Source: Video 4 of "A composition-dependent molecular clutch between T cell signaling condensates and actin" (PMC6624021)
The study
The authors rebuild, from purified proteins on a supported lipid bilayer, the condensates that the adaptor protein LAT forms with its partners in activated T cells, together with actin and myosin II, and ask how the two interact. There are no cells in this movie.

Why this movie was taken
It compares condensates of three compositions when muscle myosin II (100 nM, low salt and low ATP) is added to a membrane-attached actin network. Green: phosphorylated LAT (Alexa488), marking condensates. Magenta: rhodamine-labelled actin filaments, tethered to the bilayer by the ezrin actin-binding domain. In the merge, overlap appears white. Three panels, left to right: LAT with Grb2 and Sos1; LAT with Grb2, Sos1, pSLP-76, Nck and N-WASP; the same with WASP instead of N-WASP. TIRF microscopy, one frame every 5 s, clock printed from 0 to 120 s. Each panel is 52 µm wide; scale bar 10 µm.

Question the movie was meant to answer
How are condensates and actin filaments arranged relative to each other at the start, how does each change over time, and does this differ between the three compositions?

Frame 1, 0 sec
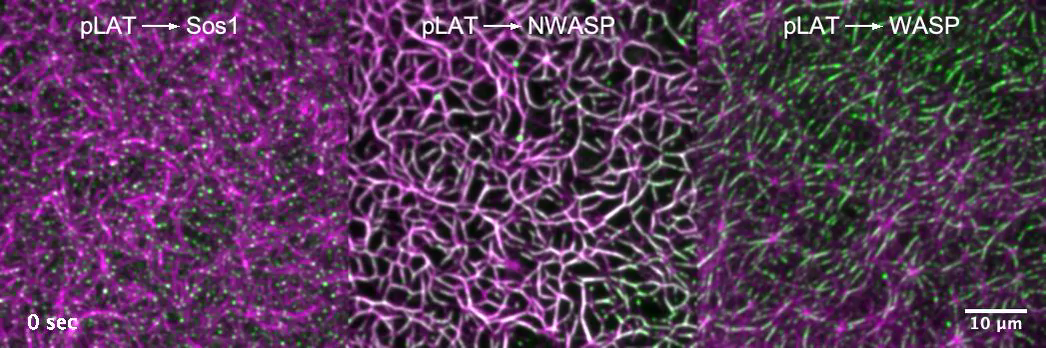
This reconstituted T cell signaling membrane lets one test whether a condensate's composition sets its grip on actin. Phosphotyrosines on LAT bind Grb2, whose SH3 domains bind Sos1, and this multivalent crosslinking gathers LAT into fluid, membrane-bound clusters. pSLP-76 and Nck extend the network to N-WASP or WASP, whose basic regions, with those of Nck, probably bind filament sides. Actin is held to the bilayer independently through the ezrin domain. Myosin II should assemble into filaments in low salt, and in a similar membrane-bound network low ATP lengthened myosin's attachment and switched the network to contraction [PMC7175421]. The question is whether condensates are carried along.

The three systems already differ. LAT–Grb2–Sos1 condensates are small, round puncta scattered through a dense filament mesh with little overlap, as expected without an actin-binding component. With N-WASP, LAT and actin coincide in a branching network around actin-poor gaps; condensates probably wet the filaments and help bundle them. With WASP, condensates are short rods, locally aligned and partly overlapping actin, suggesting weaker adhesion that still draws them out along filaments. Small actin foci with radiating LAT rods need not be myosin's work, because rods and similar nodes also form in the study's companion movie of actin networks without myosin.

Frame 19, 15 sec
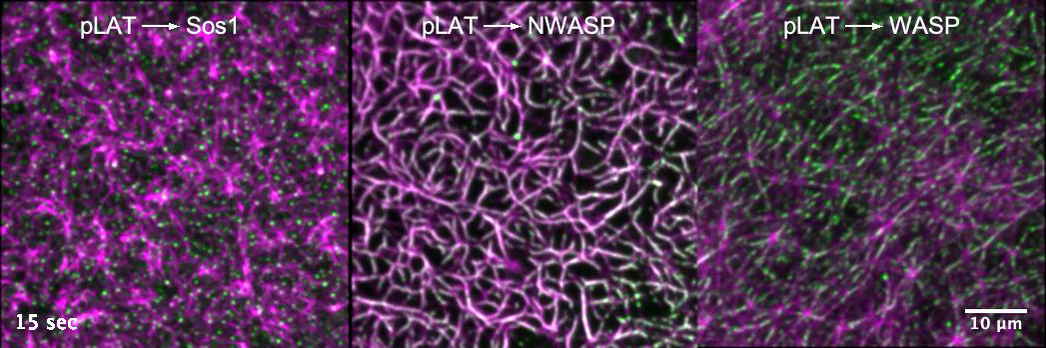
Myosin has begun to contract the LAT–Grb2–Sos1 network. Its actin changes little over the first 5 s, then by 10–15 s gathers into thicker bundles and irregular clumps separated by actin-poor gaps. This local coarsening suggests that myosin filaments are sliding neighbouring filaments together faster than the ezrin tethers resist. LAT condensates stay small, round and widely scattered, many of them now in the cleared gaps, so most have not followed the actin. That fits weak coupling, although a few puncta still overlap bundles.

The N-WASP network yields less: its main branches keep their layout while some links, especially toward the right side, bend, separate or become discontinuous. LAT and actin shift together, as expected if condensates adhere to and probably crosslink the filaments. In the WASP system, the condensates are still mostly the rods they were at the start, but between 10 and 15 s they begin to shift in step with the actin beneath them, by about 0.1 µm, the first direct sign that they are attached. Its actin foci have not clearly grown, so nothing shows them to be sites of gathering.

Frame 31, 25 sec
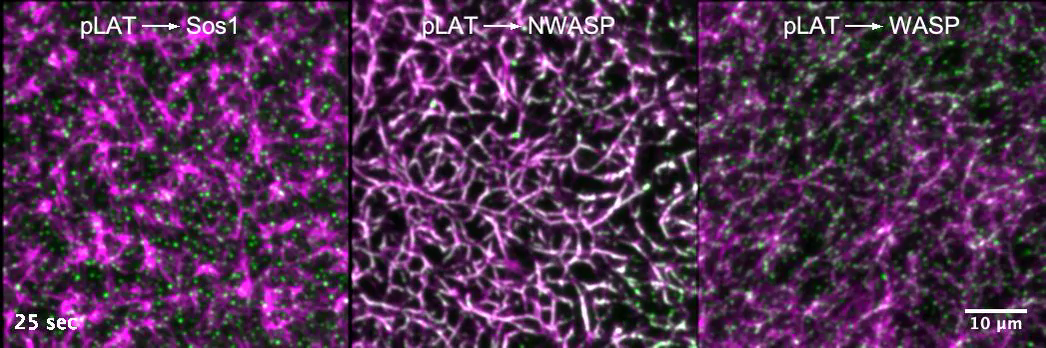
Myosin now contracts both the Sos1 and WASP networks, but their condensates respond differently. In the LAT–Grb2–Sos1 system, actin keeps condensing into separate dense clumps linked by thin strands, moving about 0.2 µm every 5 s, while LAT puncta beside the fastest actin move less than a tenth as far; a close pair stays almost where it was as filaments rearrange around it. This is stronger evidence for weak coupling than scatter alone: actin slides past without dragging them.

In the WASP system, many LAT rods shorten between 15 and 25 s, so elongated condensates fall from about a third of the total to under a fifth, though some short rods remain. Between 20 and 25 s the aligned actin breaks into a patchier mesh with widening gaps, and many LAT puncta now overlap its dense parts, though some remain in the gaps. Condensates are probably being carried by actin through moderate adhesion. The early actin foci have faded rather than grown, so they were not stable gathering centres.

The N-WASP network still holds its main layout, but toward the right edge, links shorten and thicken as gaps open, with LAT and actin retracting together.

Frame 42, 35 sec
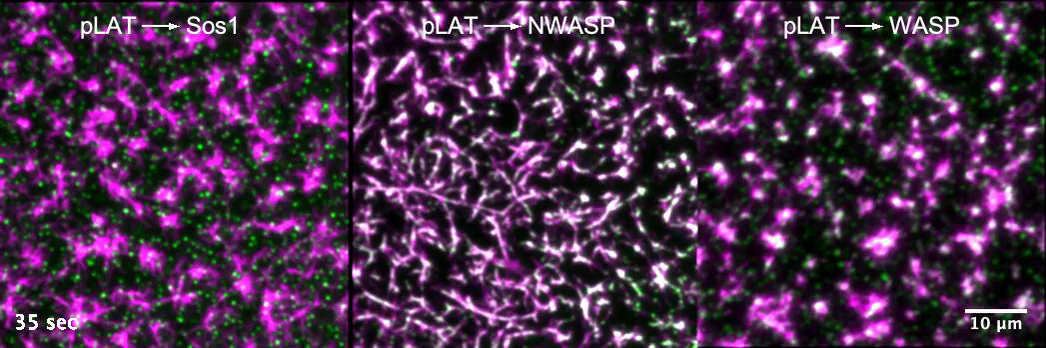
Myosin now collapses the WASP network abruptly, and much of its LAT goes with the actin. At 30 s, actin strands converge on star-shaped nodes; by 35 s most of these arms have drawn in, leaving separate compact clumps. LAT is concentrated inside them, often at the core with actin around it, so WASP condensates are evidently carried and probably merge or pack together there. The coupling is incomplete: faint puncta remain in the gaps, and one bright punctum stays put as nearby actin withdraws. The speed suggests that the mesh lost its connections and could no longer resist myosin tension.

The N-WASP network is now failing too, most advanced toward its right side, where links have broken and shortened into dense foci containing both LAT and actin. The left side keeps more long branches, perhaps because myosin acts there later or crosslinking is stronger.

In the Sos1 system, actin is moving as fast as at any time in its contraction, about 0.2 µm every 5 s, and keeps draining from the gaps into tighter clumps. Most LAT puncta stay scattered between them, still weakly coupled.

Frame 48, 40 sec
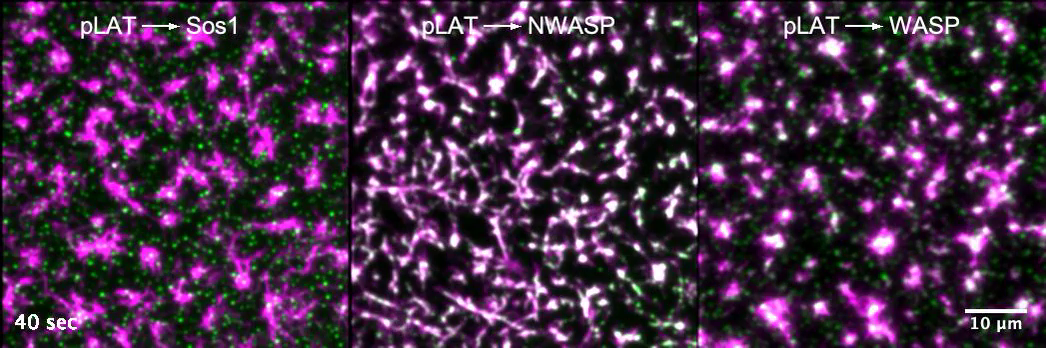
Myosin's collapse of the N-WASP network now spreads into its better-connected left side. Many fine branches and loops there have shortened into thick stubs and bright foci, and the long bundle running in from the left edge has lost much of its inner length, although parts of it and a few other bundles survive. Toward the right, the remaining links continue to draw into separate foci. LAT and actin stay together throughout, so the condensates are carried with the filaments even as the network fails. Its late failure probably reflects stronger crosslinking, though uneven myosin loading could contribute.

The WASP system has passed its fastest phase and is compacting locally: one elongated clump rounds up around a broad LAT-rich core with actin at its rim, while neighbouring clumps change less. Faint LAT puncta persist in the gaps, including the bright one that stayed behind earlier.

In the Sos1 system, actin tightens into better-defined clumps and short bundles. Most LAT remains dispersed between them, but small groups of discrete puncta now begin to gather where actin condenses, so even these condensates are not wholly free of the contracting filaments.

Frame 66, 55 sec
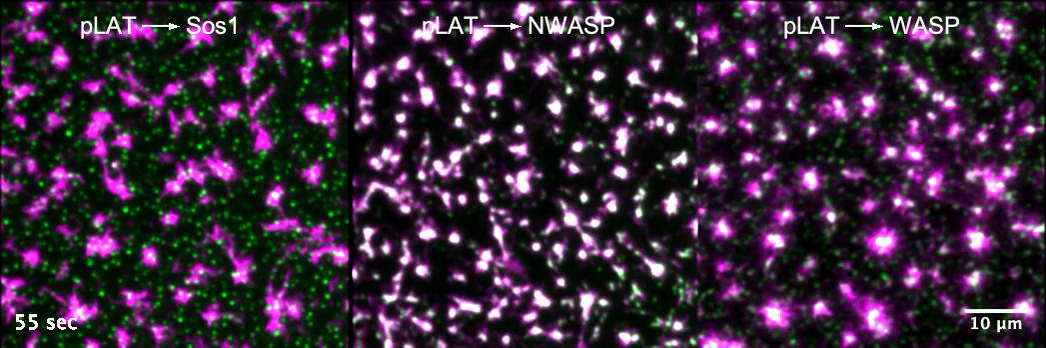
Myosin breaks up most of what remains of the N-WASP network, including the left side that held out longest. By 45 s many links there have thinned or parted; by 50 s their remnants have drawn into compact foci, and by 55 s only short bundles survive. One thin strand leading to a bright focus disappears while the focus stays put, and the long left bundle becomes a short, bent remnant. Contraction is therefore local: once links fail, each fragment pulls into its own focus, probably because tension no longer spreads across the membrane. Most LAT is carried with the fragments. One diffuse, LAT-poor actin patch, present since the start, has not contracted.

The WASP system changes more slowly, with clumps rounding around LAT-rich cores and an elongated clump breaking into smaller pieces. Many LAT puncta remain between them, along with faint actin, so capture is less complete than with N-WASP.

The Sos1 network now clears almost all actin from its gaps as the clumps become compact. Some LAT is swept in: groups of puncta crowd inside clumps, where LAT reaches more than twice its average density, and the close pair that had stayed still draws together and fuses by 50 s. Most puncta stay outside, so coupling is weak rather than absent.

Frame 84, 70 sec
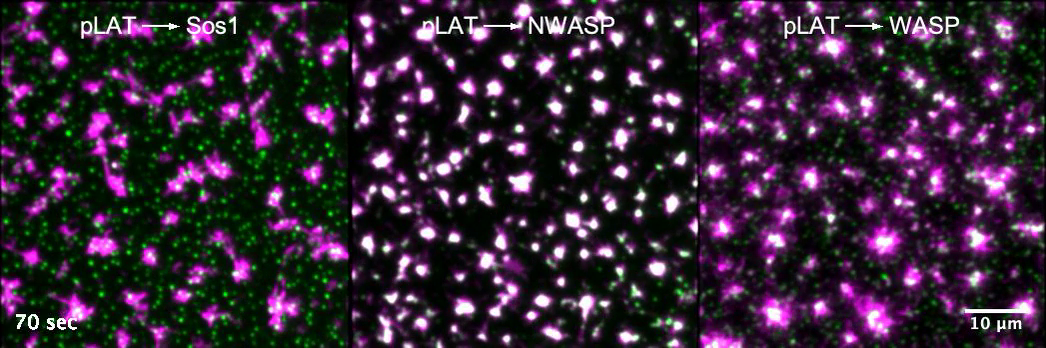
Myosin finishes drawing most of the last N-WASP links into compact foci. The bent left bundle thins at 60–65 s and splits into separate foci by 70 s, while a beaded strand below it shortens and parts. Neighbouring foci also combine: one close pair joins by 60 s, and a trio becomes one mass by 65–70 s. Irregular pieces become rounder, probably through residual contraction together with the surface tension of fluid condensates. Most isolated foci barely move, consistent with force no longer passing between them.

LAT stays with actin throughout. The LAT-poor actin patch has kept its place since the start, which may mean that condensate crosslinking helps myosin compact filaments, though locally sparse myosin, or actin stuck to the surface, would do the same.

The WASP and Sos1 systems have slowed to small local movements. WASP clumps keep LAT-rich cores amid uncaptured puncta. In the Sos1 system, the gaps are now free of actin but still full of round LAT puncta; about 30% of the LAT lies in actin clumps covering 15% of the membrane, roughly twice its share by area.

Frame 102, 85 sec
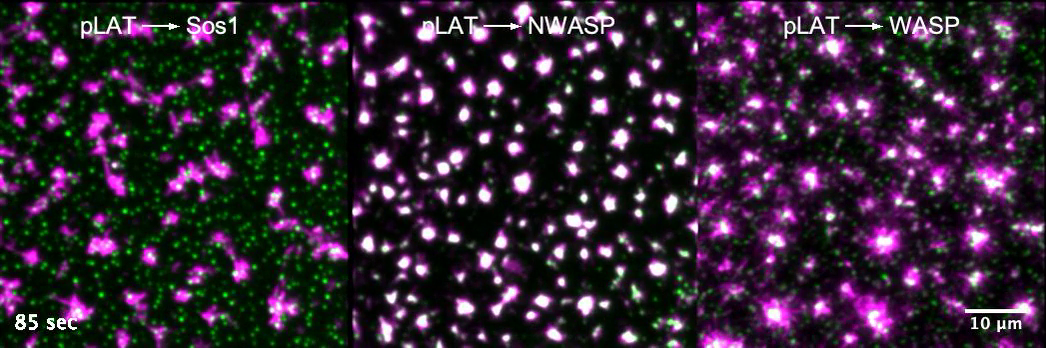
Myosin has little connected network left to pull on, so the three systems settle toward end states set by composition. The N-WASP foci shed their last fine tails and bridges and round up, for instance a tailed focus near the bottom edge, but mostly hold position. LAT remains with their actin, and only a few small LAT puncta remain free, chiefly toward the lower right.

The WASP system still makes short local pulls. One small clump containing LAT and actin moves more than 1 µm by 75 s and joins another clump by 80 s, about 2 µm from where it began. Two larger clumps elsewhere draw closer, from 3.9 to 3.3 µm apart. Residual myosin probably pulls through thin actin links too dim to resolve, carrying attached condensates, while many uncaptured LAT puncta stay in the gaps.

The Sos1 system barely changes: its actin clumps keep their irregular shapes, and the share of LAT held in them stops rising once contraction stops. Without actin-binding partners, condensates gather only modestly and only while the filaments are moving, perhaps because the tightening mesh traps and pushes them.

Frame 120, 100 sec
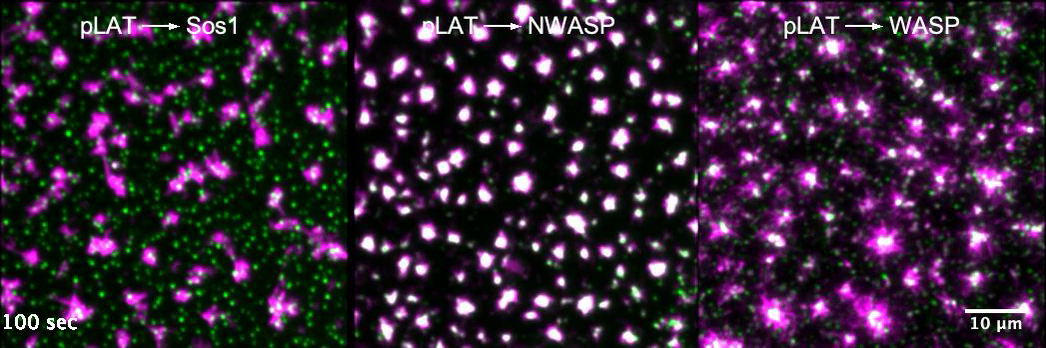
Myosin's remaining work is now local clean-up, since most foci are no longer joined by actin that could transmit force between them. In the N-WASP system, a touching pair of foci right of centre draws together from 90 s and becomes one compact mass by 100 s. LAT and actin combine as a unit, probably through residual pulling helped by the fluidity of the condensates. Most other foci hold position, and the LAT-poor actin patch persists.

In the WASP system, a short actin streak carrying LAT sits between two large clumps until 90 s. By 95 s it has swung into an oblique strand, and by 100 s it has drawn in beside a small clump roughly 3 µm away. This second short transfer supports the idea of local actin links that still carry adherent condensates. The large clumps keep their LAT-rich cores and actin fringes, with many puncta uncaptured around them.

The Sos1 system is essentially unchanged: a minority of its LAT stays held in the stalled actin clumps, and the rest remains as puncta between them.

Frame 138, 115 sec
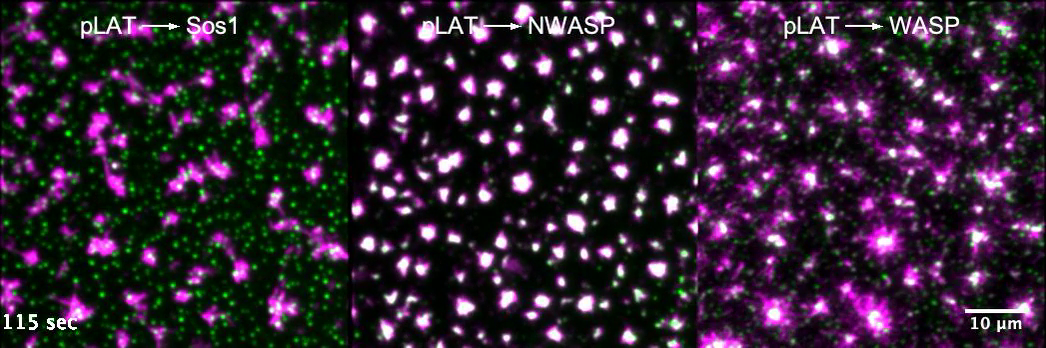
Myosin has almost exhausted the contraction it can produce, leaving only mergers between close neighbours. In the N-WASP system, two adjacent foci left of centre draw together from about 105 s, and another pair near the right edge joins by 110 s. LAT and actin move as one in both. The joined masses are still elongated at 115 s, so they relax much more slowly than a simple liquid droplet would; the enclosed actin probably stiffens them. Most other foci stay put, and the LAT-poor actin patch persists.

In the WASP system, a small two-part fragment compacts by 105–110 s, and a curved string beside a clump shortens, with LAT and actin retracting together. Larger clumps keep their LAT-rich cores, actin fringes and positions, while many LAT puncta remain uncaptured.

The Sos1 system has not visibly changed: most of its LAT lies outside the stalled actin clumps, consistent with weak coupling of this composition to filaments.

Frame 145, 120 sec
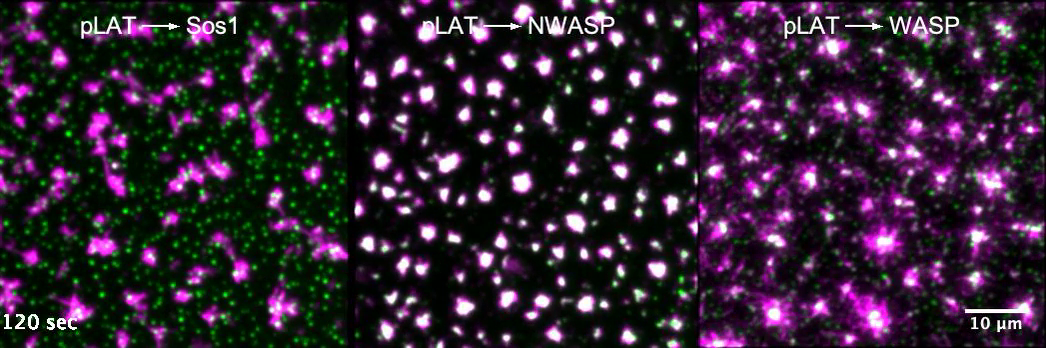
Myosin's contraction has all but run out by the last time point, with only small local adjustments left. In the N-WASP system, the pair of foci left of centre that had been drawing together loses its notch and becomes one elongated mass, with LAT and actin still joined. In the WASP system, one clump absorbs a small LAT-bearing satellite at its edge, while the larger clumps keep their LAT-rich cores, actin fringes and neighbouring free puncta. The Sos1 system does not visibly change.

Across the movie, actin contracts in all three systems, but LAT follows according to composition. Within the densest 15% of the actin area, LAT's share rises from 22% to 31% with Sos1, from 27% to 46% with WASP and from 36% to 69% with N-WASP. The likeliest reason is graded adhesion to filaments, strongest with N-WASP, which would also explain its initial overlap with actin and later collapse. The study's companion movie supports this: changing N-WASP's basic region changes both overlap and capture. One field per composition cannot exclude differences in actin density or myosin loading, particularly for the timing.

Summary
Phosphorylated LAT, crosslinked by its binding partners, forms condensates on a membrane that also carries tethered actin. Myosin II contracts the actin in all three systems, but condensates follow only as far as their composition couples them to filaments. The Sos1 network starts to gather by 10–15 s, contracts fastest around 25–35 s, clears its gaps by about 60 s and nearly stops by 70 s; actin mostly slides past its LAT puncta, but a minority collects in the clumps from about 35 s. WASP rods begin to shift with actin by 15 s and many shorten by 25 s; the network collapses abruptly at 30–35 s, carrying much LAT into clump cores but leaving many puncta behind. The N-WASP network, in which LAT and actin coincide from the start and move together, keeps its main layout until about 25 s, fails from right to left, and becomes isolated foci by about 70 s. Once links break, force probably no longer spreads across the membrane, so later changes are short transfers, rounding and mergers of neighbours. Graded adhesion to filaments is the likeliest explanation; myosin itself is not visible.

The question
At 0 s, Sos1 condensates are round puncta scattered through the actin with little overlap, N-WASP condensates coincide with a branching actin network, and WASP condensates are short rods partly overlapping filaments. By 120 s, the densest 15% of the actin area holds about 31% of LAT with Sos1 (22% at the start), 46% with WASP (27%) and 69% with N-WASP (36%). Most Sos1 puncta therefore remain between actin clumps, with modest gathering at 35–60 s. N-WASP condensates move with actin into shared compact foci (35–100 s). WASP condensates move partly, forming LAT-rich cores with actin fringes beside uncaptured puncta (35–120 s). The movie answers the descriptive question clearly for these fields. It answers the cause only partly: one field per composition, without visible myosin, cannot exclude differences in actin density or myosin loading. Companion movies of the study support adhesion: without myosin, WASP and N-WASP condensates already stretch along filaments while Sos1 puncta stay round, and N-WASP with a basic rather than neutral region overlaps actin more, is captured more fully and collapses later.

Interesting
1. LAT fills about half of each WASP actin clump's area, about 70% of an N-WASP focus and about 40% of a Sos1 clump. Actin is brightest where LAT is, so filaments are not excluded from the cores; the WASP fringe is more likely filaments that weakly wetting condensates leave bare. The ranking is fairly certain, though actin saturates in the cores; the cause is not. Unsaturated super-resolution imaging while varying Nck or WASP basic regions could test it.

2. Many WASP rods shorten by 25 s, before or as the network collapses at 30–35 s. Since rods also form without myosin in the companion movie, adhesion to filaments probably stretches the fluid condensates, which round up when filaments shift or detach. I am moderately sure of the order, less of the mechanism. Tracking rods with inactive myosin, and measuring fluidity by FRAP, would help.

3. Faint actin between WASP clumps rises gradually by about a quarter from 40 to 120 s while LAT there falls, whereas the gaps of the other two systems empty of actin. Relaxation of clumps as ATP runs out is unlikely, because in a similar network low ATP favoured contraction and fresh ATP released myosin [PMC7175421]. Loose filaments may instead rebind the membrane. Confidence is low, since background or focus could contribute. Unscaled intensity measurements and washing out free actin would separate these.

